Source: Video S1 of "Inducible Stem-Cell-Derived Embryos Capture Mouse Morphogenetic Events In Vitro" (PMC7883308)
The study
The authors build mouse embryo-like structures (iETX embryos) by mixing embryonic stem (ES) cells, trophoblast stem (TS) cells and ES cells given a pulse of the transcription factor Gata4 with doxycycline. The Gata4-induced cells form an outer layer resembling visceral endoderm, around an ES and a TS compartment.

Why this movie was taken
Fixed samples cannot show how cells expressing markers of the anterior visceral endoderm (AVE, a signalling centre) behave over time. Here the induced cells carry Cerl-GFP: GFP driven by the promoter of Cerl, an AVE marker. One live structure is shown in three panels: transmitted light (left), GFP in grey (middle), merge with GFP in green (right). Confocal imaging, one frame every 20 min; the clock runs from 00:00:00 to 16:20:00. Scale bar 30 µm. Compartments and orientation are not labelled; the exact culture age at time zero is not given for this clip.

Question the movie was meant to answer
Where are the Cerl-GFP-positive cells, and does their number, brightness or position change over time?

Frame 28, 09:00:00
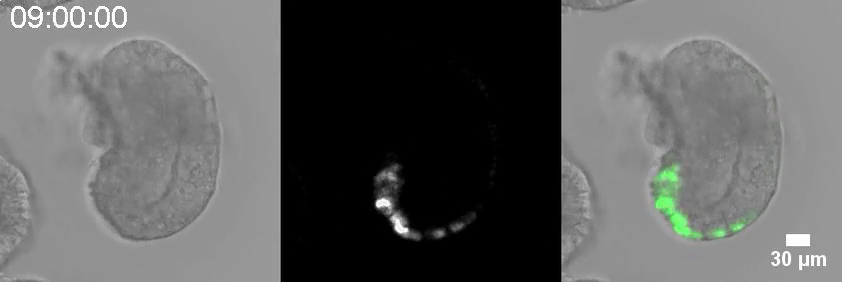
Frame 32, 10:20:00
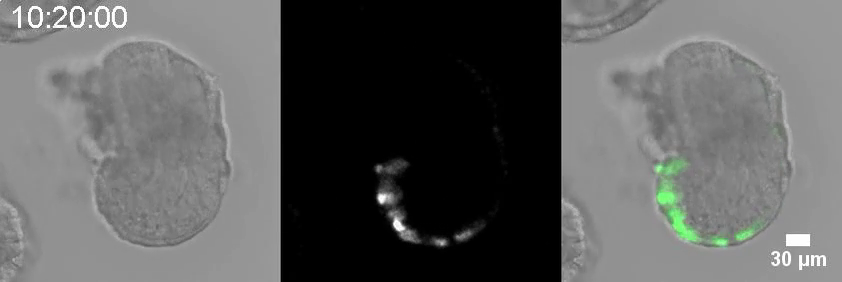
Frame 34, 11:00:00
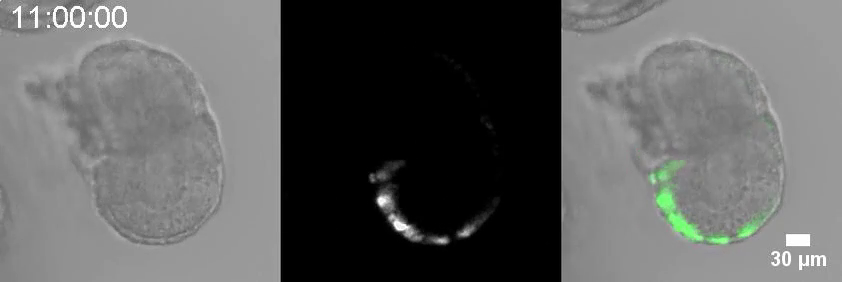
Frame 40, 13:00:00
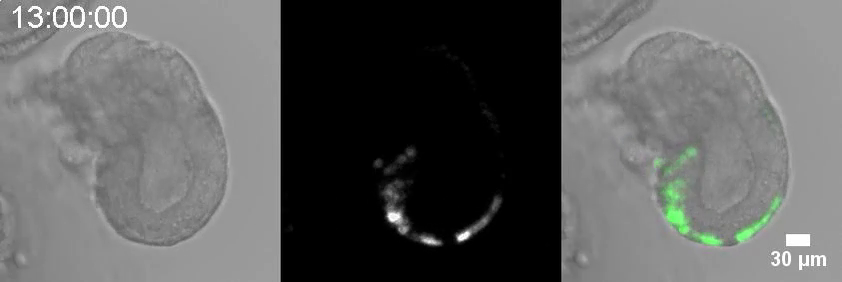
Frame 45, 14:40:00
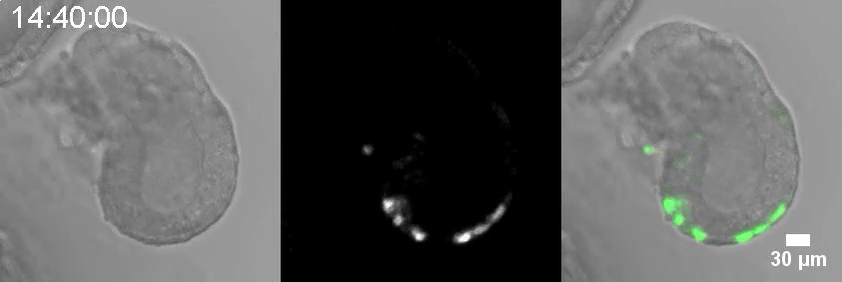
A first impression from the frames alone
Cerl-GFP-positive cells appear to line a cleft between the two compartments. Seen: diffuse signal at the front condenses into an inward-pointing bar by 10:20, lengthens by 11:00, and resolves into a chain of small rounded spots from 12:00, reaching well inside the outline. Established: in embryos AVE cells stop at the epiblast-extraembryonic border and turn sideways along the surface; they are not known to enter between the compartments. Inference: positive cells may follow a groove inward, be folded in by growth of the two lobes, or be pushed in by followers arriving behind. Surface cells in a tilted groove, seen face-on, could look the same.

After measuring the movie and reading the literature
Signalling-centre cells appear to bend inward at notch
In one of two filmed stem-cell-built mouse embryo models, a dim row of glowing anterior-type cells shows inside the outline at the notch between its two halves for about four hours, but the images cannot tell cells entering a cleft from cells spreading sideways over the surface.

No depth data are available, so whether these cells enter a cleft cannot be settled here. The AVE is a patch of outer-layer cells that moves up one side of the egg cylinder and, in embryos, stops at the epiblast-extraembryonic border and turns sideways. The first reader saw Cerl-GFP cells apparently lining a cleft at that border in one iETX structure.

The signal is real, in 13 of 13 frames of this one structure. A row of GFP extends inward from the notch: 40-42 um at first, about 50 um from 12:00, 54-60 um by 14:00. Surface GFP elsewhere stays within about 18 um of the outline. Overlaid on transmitted light, the row follows roughly the upper edge of the ES wall, but no open cleft is visible beyond the notch.

Three facts weaken the cleft reading. An equally long hook formed at 04:40-05:40 and largely reversed, so only the chain after 12:00 is new. In frames 41-43 a second GFP patch crosses the ES wall away from the boundary. And the paper fixed this same structure after filming: Fig. S3G top, a maximum projection, shows separate GFP cells over roughly the left half of the ES face, some just under the boundary, but no line along it.

I favour sideways spreading within the outer layer, cut obliquely near the notch (about 55%). It agrees with embryos, where AVE cells at the border are displaced laterally and stop transcribing a marker gene, and with the one other filmed structure, where cells scatter. Two measurements go against it or its focus argument: the chain persists in frames 41-43, when the cavity edge is sharpest, which suggests a plane near the middle; and the medial GFP halves between frames 41 and 43 with no change in sharpness, before sharpness falls at 44. Focus can therefore explain only part of the fading. A furrow lined by outer cells (about 25%) and internal cells or fragments (about 15%) remain open. A GFP bead leaving the notch from frame 43 shows that some positive material is shed. Sideways movement, folding and pushing are all untested; no cell was tracked.

The paper prints the start of the hook in Fig. 3Q (27 h) and S3E without comment. Its tracks end before the chain, and its angle measure cannot record inward displacement. The chain was not found in the one other independent Cerl-GFP movie, a weak control. The authors' 2-um z-stacks at 12:00-14:00, resliced through the notch, would decide it. Interest is modest: one structure, with an ordinary explanation at least as likely.

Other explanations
1. Outer-layer cells lining a real furrow (about 25%). For: the bar starts at the notch and runs with the upper edge of the ES wall beneath darker tissue. Against: no open cleft visible past the notch; in frames 31-36 the row lies slightly below the dark line, not clearly on it; no line along the boundary in S3G. Test needed: laminin and an apical marker in depth; not available.
2. Cells or fragments inside: ingression, engulfed dying cells, or misplaced induced cells (about 15%). For: small rounded spots; second patch across the ES wall; fading before the focus change; a bright GFP bead leaves the notch from frame 43. Against: no cell traced inward from the surface; S3G does not resolve depth.
3. Imaging artefact such as reflection or compression (about 5%). Against: coherent over 13 frames, moves with tissue.
Pushing by followers versus folding by lobe growth: untested.

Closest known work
Nearest, opened: PMC3042994: AVE and VE cells halt at the epiblast-ExE border, distort and move laterally within an intact epithelium. Same end point; real embryos in surface view, no inward row. Opened: PMC11511681: AVE cells at the boundary are displaced laterally by later cells and stop transcribing Hhex. Same: scattering and marker loss; differs: embryos, no cleft. Opened: PMC7883308 (source): onset of the hook shown, later chain undiscussed. Abstracts only: PMC3274502, PMC6553843, PMC4216468; PMC9534772, PMC9439721. Left as new, if anything: an inward row at the notch of one iETX structure after 12:00. Five searches of titles and abstracts gave no report of AVE cells lining such a furrow; a weak negative.

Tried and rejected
Outline depth: a trend only, because debris is included; a GFP-only reach was measured as well. Full registration of mmc4 gave no output; a reduced version matched its frame 21 to main frame 30 (r 0.90; frame 29, 0.89), earlier frames less consistently. S3G as a decisive depth test: rejected, projection only. Focus change as the full cause of the fading: rejected, since GFP halves from frame 41 to 43 at constant sharpness. Cell loss as the cause: also unproven. Some spot fits were unusable.

